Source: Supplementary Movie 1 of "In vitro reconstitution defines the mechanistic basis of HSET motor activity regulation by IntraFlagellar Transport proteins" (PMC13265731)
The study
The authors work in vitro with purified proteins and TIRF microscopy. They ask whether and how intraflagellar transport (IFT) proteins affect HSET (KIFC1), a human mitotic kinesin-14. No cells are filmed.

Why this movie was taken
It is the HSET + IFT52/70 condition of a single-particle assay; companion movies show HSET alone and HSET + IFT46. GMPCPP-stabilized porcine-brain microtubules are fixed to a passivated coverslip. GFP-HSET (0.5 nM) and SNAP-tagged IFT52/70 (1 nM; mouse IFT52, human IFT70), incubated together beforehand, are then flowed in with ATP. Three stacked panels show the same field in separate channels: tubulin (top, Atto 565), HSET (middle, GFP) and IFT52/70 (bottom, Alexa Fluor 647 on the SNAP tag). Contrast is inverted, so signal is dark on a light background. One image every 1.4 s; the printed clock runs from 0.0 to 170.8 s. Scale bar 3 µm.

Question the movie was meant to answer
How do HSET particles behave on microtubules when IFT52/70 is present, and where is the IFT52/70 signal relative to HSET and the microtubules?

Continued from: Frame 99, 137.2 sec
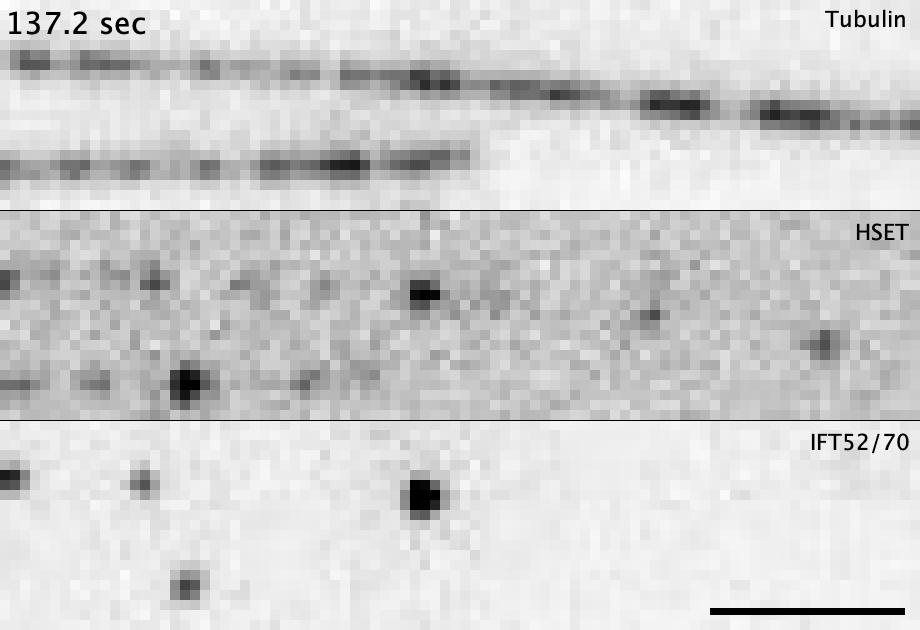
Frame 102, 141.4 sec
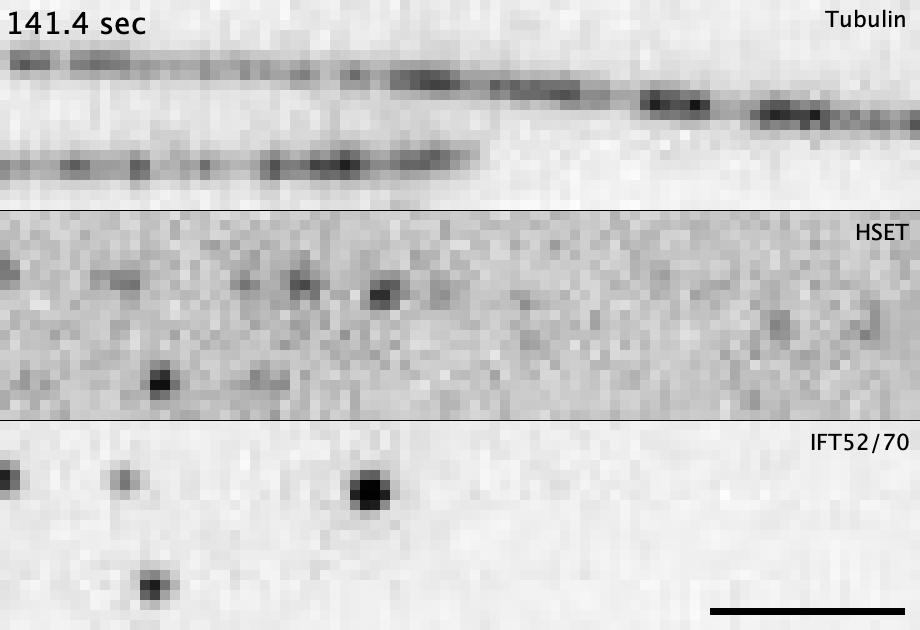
HSET–IFT52/70 complexes step along both microtubules again, and the one on the short microtubule ends its long stall. Its IFT52/70 moves about 0.5 µm away from the visible end in 4.2 s, mostly after 138.6 s, with strong HSET throughout. The stall was therefore reversible, not permanent sticking to the lattice or glass; what released it is not visible.

On the long microtubule, the bright IFT52/70 advances about 0.8 µm in the shared direction, or 0.2 µm/s, in uneven steps but without reversal. This supports motor-driven transport over free diffusion. HSET repeatedly appears up to 0.3 µm behind, near where IFT52/70 was one frame earlier, as expected if HSET is imaged first while the complex moves. The trailing pair covers about 0.3 µm as its HSET becomes diffuse, and the edge complex stays stalled.

HSET without IFT52/70 briefly appears just behind the bright complex at 140.0 s and in other shifting patches, consistent with diffusion or brief binding. One weak HSET spot between the trailing and bright complexes instead keeps its place throughout, so HSET without visible partner can also dwell.

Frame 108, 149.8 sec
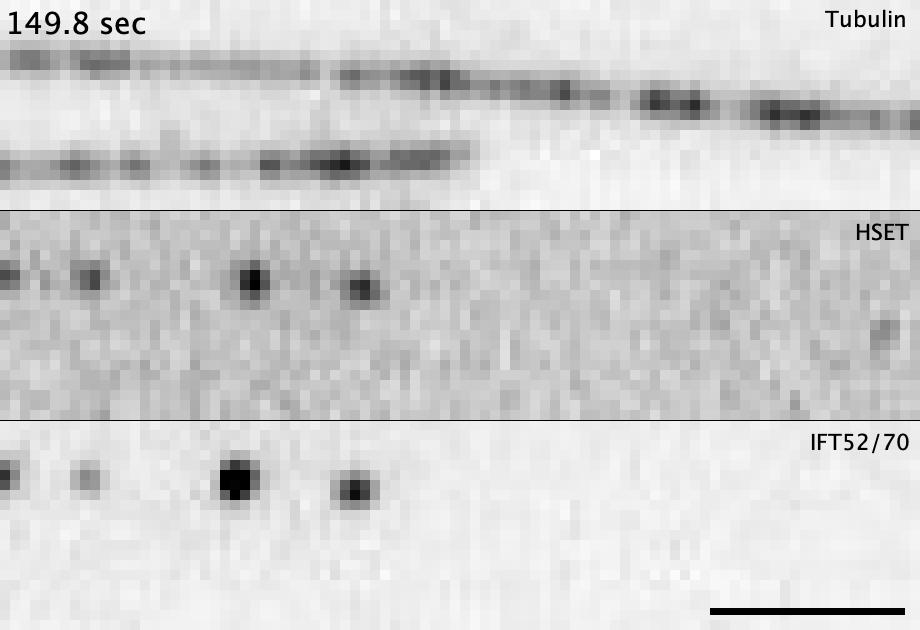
The bright HSET–IFT52/70 complex on the long microtubule is now in its most sustained run, best explained by processive minus-end-directed stepping. Its IFT52/70 advances about 2.1 µm in 8.4 s, or 0.25 µm/s, progressing in every frame without pause or reversal. HSET stays beside or just behind it, though smeared at 145.6 s. The dimming trailing pair covers only 0.6 µm on the same microtubule, near 0.07 µm/s. Shared ATP and lattice argue that speed differs between complexes, perhaps through the number of engaged motors.

The short-microtubule complex loses strong HSET and IFT52/70 together by 142.8 s, so it probably detached as one unit soon after resuming movement. Only weak HSET patches follow.

New IFT52/70 lands on the long microtubule by 147.0 s, about 0.9 µm ahead of the nearest HSET; the two nearly coincide by 148.4 s. Landing between exposures or HSET diffusing in could explain this. It then shifts about 0.3 µm in the shared direction, too little to establish a run.

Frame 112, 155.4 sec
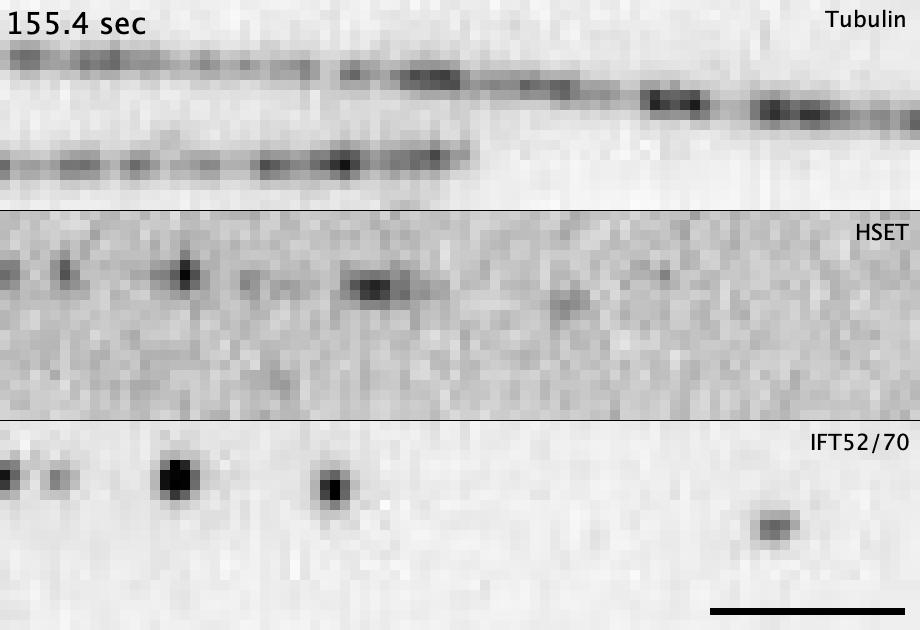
Two HSET–IFT52/70 complexes on the long microtubule now show contrasting behaviour: directed stepping and rapid diffusion. The bright complex pauses until 151.2 s, then its IFT52/70 advances about 0.9 µm in 4.2 s without reversal. HSET overlaps it during the pause but lies behind once movement resumes, supporting sequential exposure rather than separation.

The newer complex moves back and forth: its IFT52/70, seen about 0.6 µm closer to the bright complex at 152.6 s, jumps back 0.7 µm by 154.0 s, then forward 0.4 µm. Smeared HSET shifts with it, so both proteins probably diffuse together, and its earlier small shift was not the start of a run. Its IFT52/70 is not distinct at 151.2 s; it may have overlapped the bright complex, though blinking or rebinding is possible.

The trailing pair keeps near 0.08 µm/s, its HSET distinct again at 155.4 s. HSET alone remains patchy on both lattices, and new IFT52/70 appears far along the long microtubule without clear HSET, perhaps just landed.

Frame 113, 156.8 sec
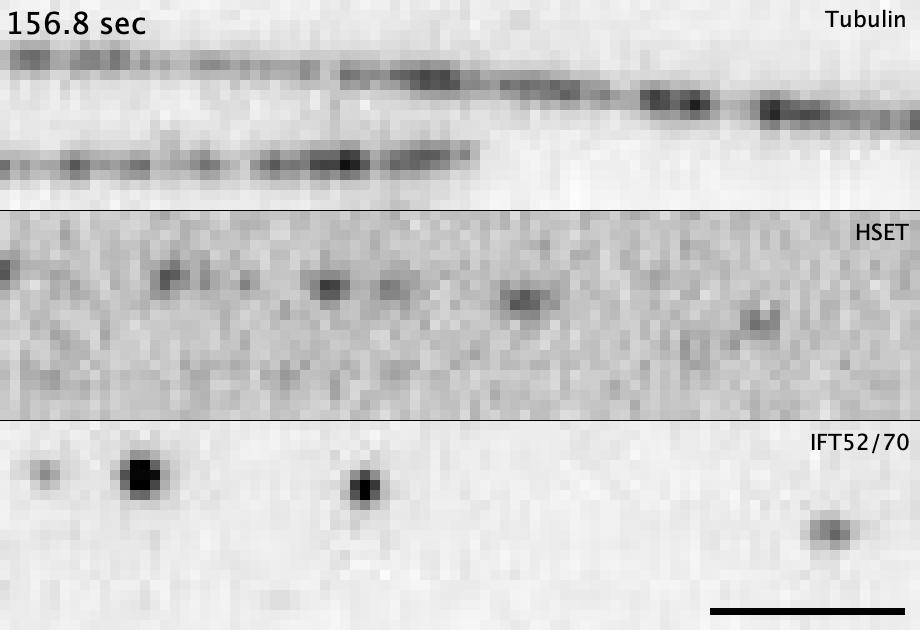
HSET–IFT52/70 complexes on the long microtubule show both directed stepping and diffusion within one 1.4 s interval. The bright complex's IFT52/70 advances about 0.5 µm in the shared direction, or 0.4 µm/s, faster than most of its run. HSET lies about 0.4 µm behind, near the previous IFT52/70 position, again as expected from sequential exposure.

The newer complex's IFT52/70 instead moves about 0.5 µm backward. HSET now sits where that IFT52/70 was one frame earlier, so the two probably diffuse together. Farther along, the recently landed IFT52/70 shifts about 0.9 µm in the same backward direction, and weak HSET appears near its former site. This favours joint landing followed by diffusion, though independent HSET arrival is possible.

The dim trailing IFT52/70 advances about 0.2 µm without distinct HSET. At the field's edge IFT52/70 disappears while HSET remains, so the complex may have left between exposures, or IFT52/70 bleached or unbound. HSET also forms a distinct patch without IFT52/70.

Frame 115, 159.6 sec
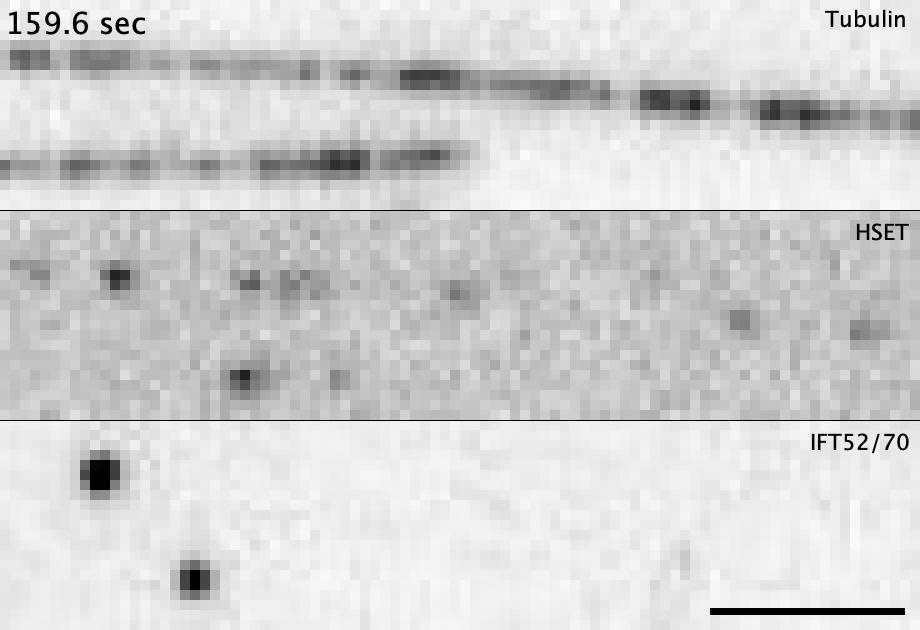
HSET–IFT52/70 complexes continue directed travel on the long microtubule while a new joint arrival appears on the short one. The bright complex's IFT52/70 advances about 0.6 µm in 2.8 s, or 0.2 µm/s, without reversal. HSET again lies near the previous IFT52/70 position, supporting motor stepping by one complex imaged sequentially.

The diffusing complex stays nearly still until 158.2 s, with strong HSET directly beneath its IFT52/70. This supports joint diffusion, and both signals leave that site by 159.6 s, probably as one unit. Strong HSET and IFT52/70 then appear on the short microtubule, about 0.75 µm apart. A complex landing and diffusing between exposures could explain the gap; whether it hopped across from the long microtubule cannot be told.

The long-dimming IFT52/70 ahead of the bright complex vanishes by 158.2 s while weak HSET persists nearby, making bleaching plausible. The far IFT52/70 also disappears, leaving faint HSET patches, and HSET at the field's edge is lost.

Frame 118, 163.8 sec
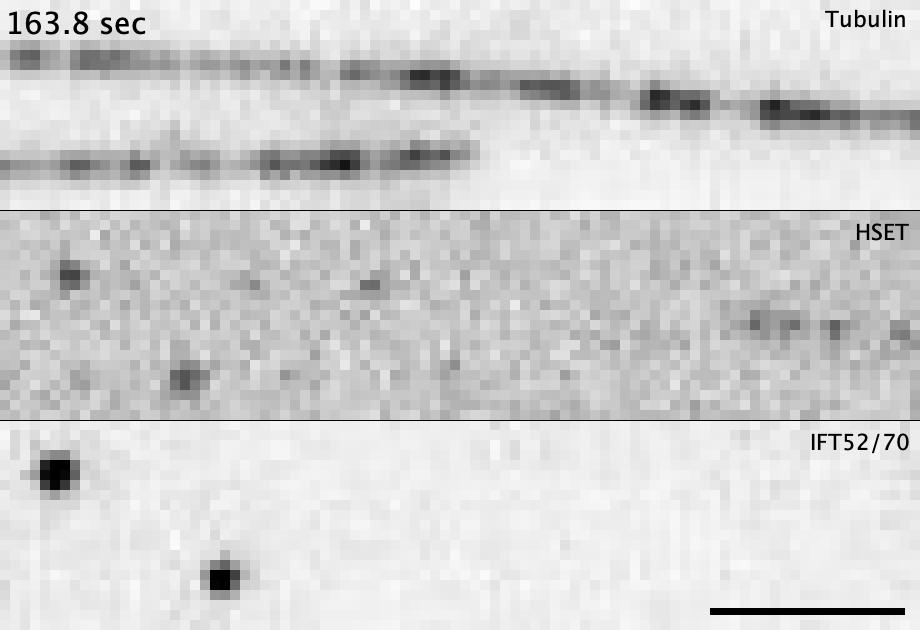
HSET–IFT52/70 complexes keep showing two modes of motion, directed stepping on the long microtubule and diffusion on the short one. The bright complex's IFT52/70 advances about 0.7 µm in the shared direction in 4.2 s, or 0.16 µm/s, in nearly equal steps with HSET overlapping or just behind. That regularity favours processive motor stepping.

On the short microtubule, IFT52/70 moves about 0.25 µm toward the visible end, back by the same amount, then forward 0.4 µm. HSET reverses too, each time appearing within about 0.15 µm of where IFT52/70 was one frame earlier, although the two signals lie up to 0.55 µm apart within a frame. This strongly suggests one joint complex diffusing between exposures, and strengthens that explanation for the gap at 159.6 s. Strong HSET with IFT52/70 is therefore not enough for directed travel.

IFT52/70 appears only briefly and faintly at the field's edge on the short microtubule at 162.4 s. HSET alone remains in weak, shifting patches.

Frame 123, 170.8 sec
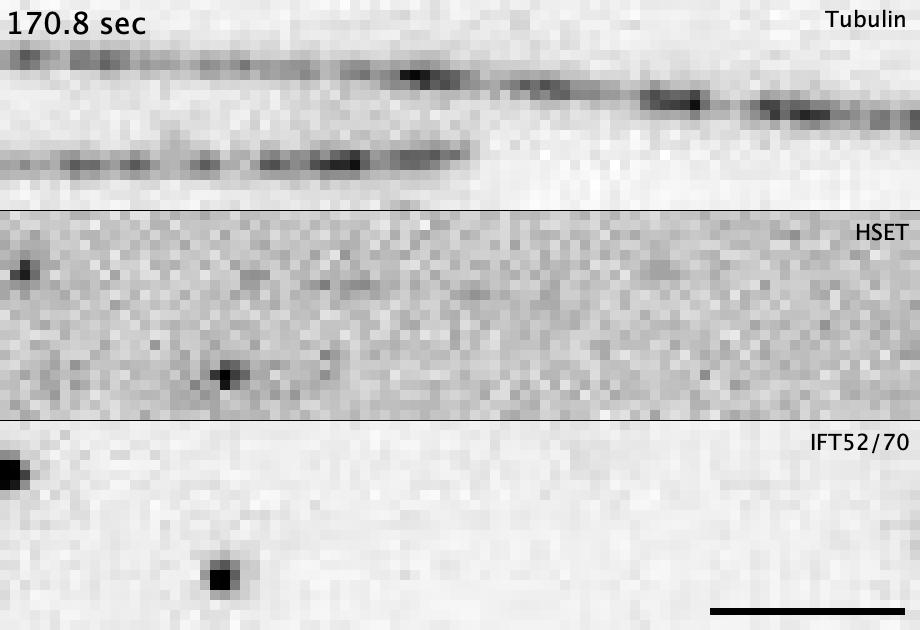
HSET–IFT52/70 complexes switch from movement to stalling on both microtubules while both proteins stay bound. On the long microtubule, the bright complex's IFT52/70 advances about 0.6 µm by 166.6 s, or 0.2 µm/s, then wavers by only about 0.1 µm at the field's edge, with HSET following. The large assembly and an earlier runner also stopped near here, so a microtubule minus end or local obstacle becomes more plausible, although the end itself is not clearly resolved.

On the short microtubule, the diffusing complex becomes fixed. Its IFT52/70 holds position from 163.8 s, and HSET coincides with it from 165.2 s onward. Closing the gap once movement stops strongly supports sequential exposure of one complex. The pause probably reflects tighter lattice attachment, but its cause is not visible.

Farther along the long microtubule, strong HSET and blurred, faint IFT52/70 coincide only at 165.2 s, consistent with a brief joint visit. HSET without IFT52/70 otherwise remains weak and mostly shifting, although the weak spot first noted around 140 s still flickers at the same site, now without any complex nearby.

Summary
HSET, a minus-end-directed kinesin-14, binds stabilized microtubules and appears to carry IFT52/70 along them as a joint complex. From the start (0 s), HSET without detectable IFT52/70 formed mostly weak or brief patches without consistent direction, as expected for diffusion or short binding; a few lingered, including a weak spot fixed from about 125 s. Particles carrying both proteins often ran persistently one way: on the long microtubule from 0 to 53 s (4.7 µm), 55 to 157 s (7.9 µm), 92 to 120 s (4.4 µm) and 129 to 167 s (7.4 µm), and on the short one from about 57 to 98 s and 101 to 141 s. Long-microtubule runs averaged 0.08–0.2 µm/s, short-microtubule ones about 0.05 µm/s because of stalls and slips. Other joint complexes diffused (42–50 and 147–158 s), visited briefly (124–126 s), or stalled and restarted (115–141 s). Strong HSET was present during both runs and stalls. Several pairs vanished together, consistent with leaving as units.

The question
The movie answers this partly. Localization is fairly clear: distinct IFT52/70 particles lie mostly on microtubules and usually coincide with HSET or lead it slightly. The lead disappears when complexes stall, and moving HSET lies closer to where IFT52/70 was one frame earlier, so it fits sequential exposure of one complex, HSET first. Apparent IFT52/70 without HSET often gained HSET a frame later. This fits earlier pull-downs showing that HSET binds an IFT-B subcomplex containing IFT52 and IFT70 directly (PMC7271317). HSET bearing IFT52/70 can move directionally (55–157 s, 129–167 s), but also diffuses (147–158 s) or stalls (115–139 s). HSET without detectable IFT52/70 made no comparable run. In the companion HSET-alone movie, the main particle wandered back and forth for about a minute after an initial shift, and another sat still for about 40 s; none made a sustained run. Association with directed motion is therefore strong, and a role for IFT52/70 is supported, but each movie shows few particles on one or two microtubules. Unmarked polarity leaves minus-end direction inferred.

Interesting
1. On the long microtubule, the four sustained runs rank in the same order by speed and by IFT52/70 and HSET brightness (0.08, 0.09, 0.16 and 0.2 µm/s). Larger assemblies may engage more motors; HSET clustered by soluble tubulin becomes processive, and the tubulin it carries moves at about 0.15 µm/s (PMC6037785). Low confidence: four runs, and bright complexes on the short microtubule were slow or stalled. Photobleaching-step counts for both proteins, plotted against speed, would test this.

2. HSET dimmed and recovered beneath persisting IFT52/70 (73–84 s, 124–137 s). Motors might exchange within a complex, although diffusing HSET or focus changes could contribute. Low to moderate confidence. HSET in two labels, mixed after complexes form, or simultaneous two-channel imaging, would test it.

3. Several complexes stopped near the same place at the field's edge (0–42, 120–155 and 167–171 s). They might be dwelling at a minus end, as tubulin carried by HSET does (PMC6037785), which could matter for gathering minus ends in spindles, or have met an obstacle. Low confidence, because no end is resolved. Polarity-marked microtubules and a wider field would distinguish these.

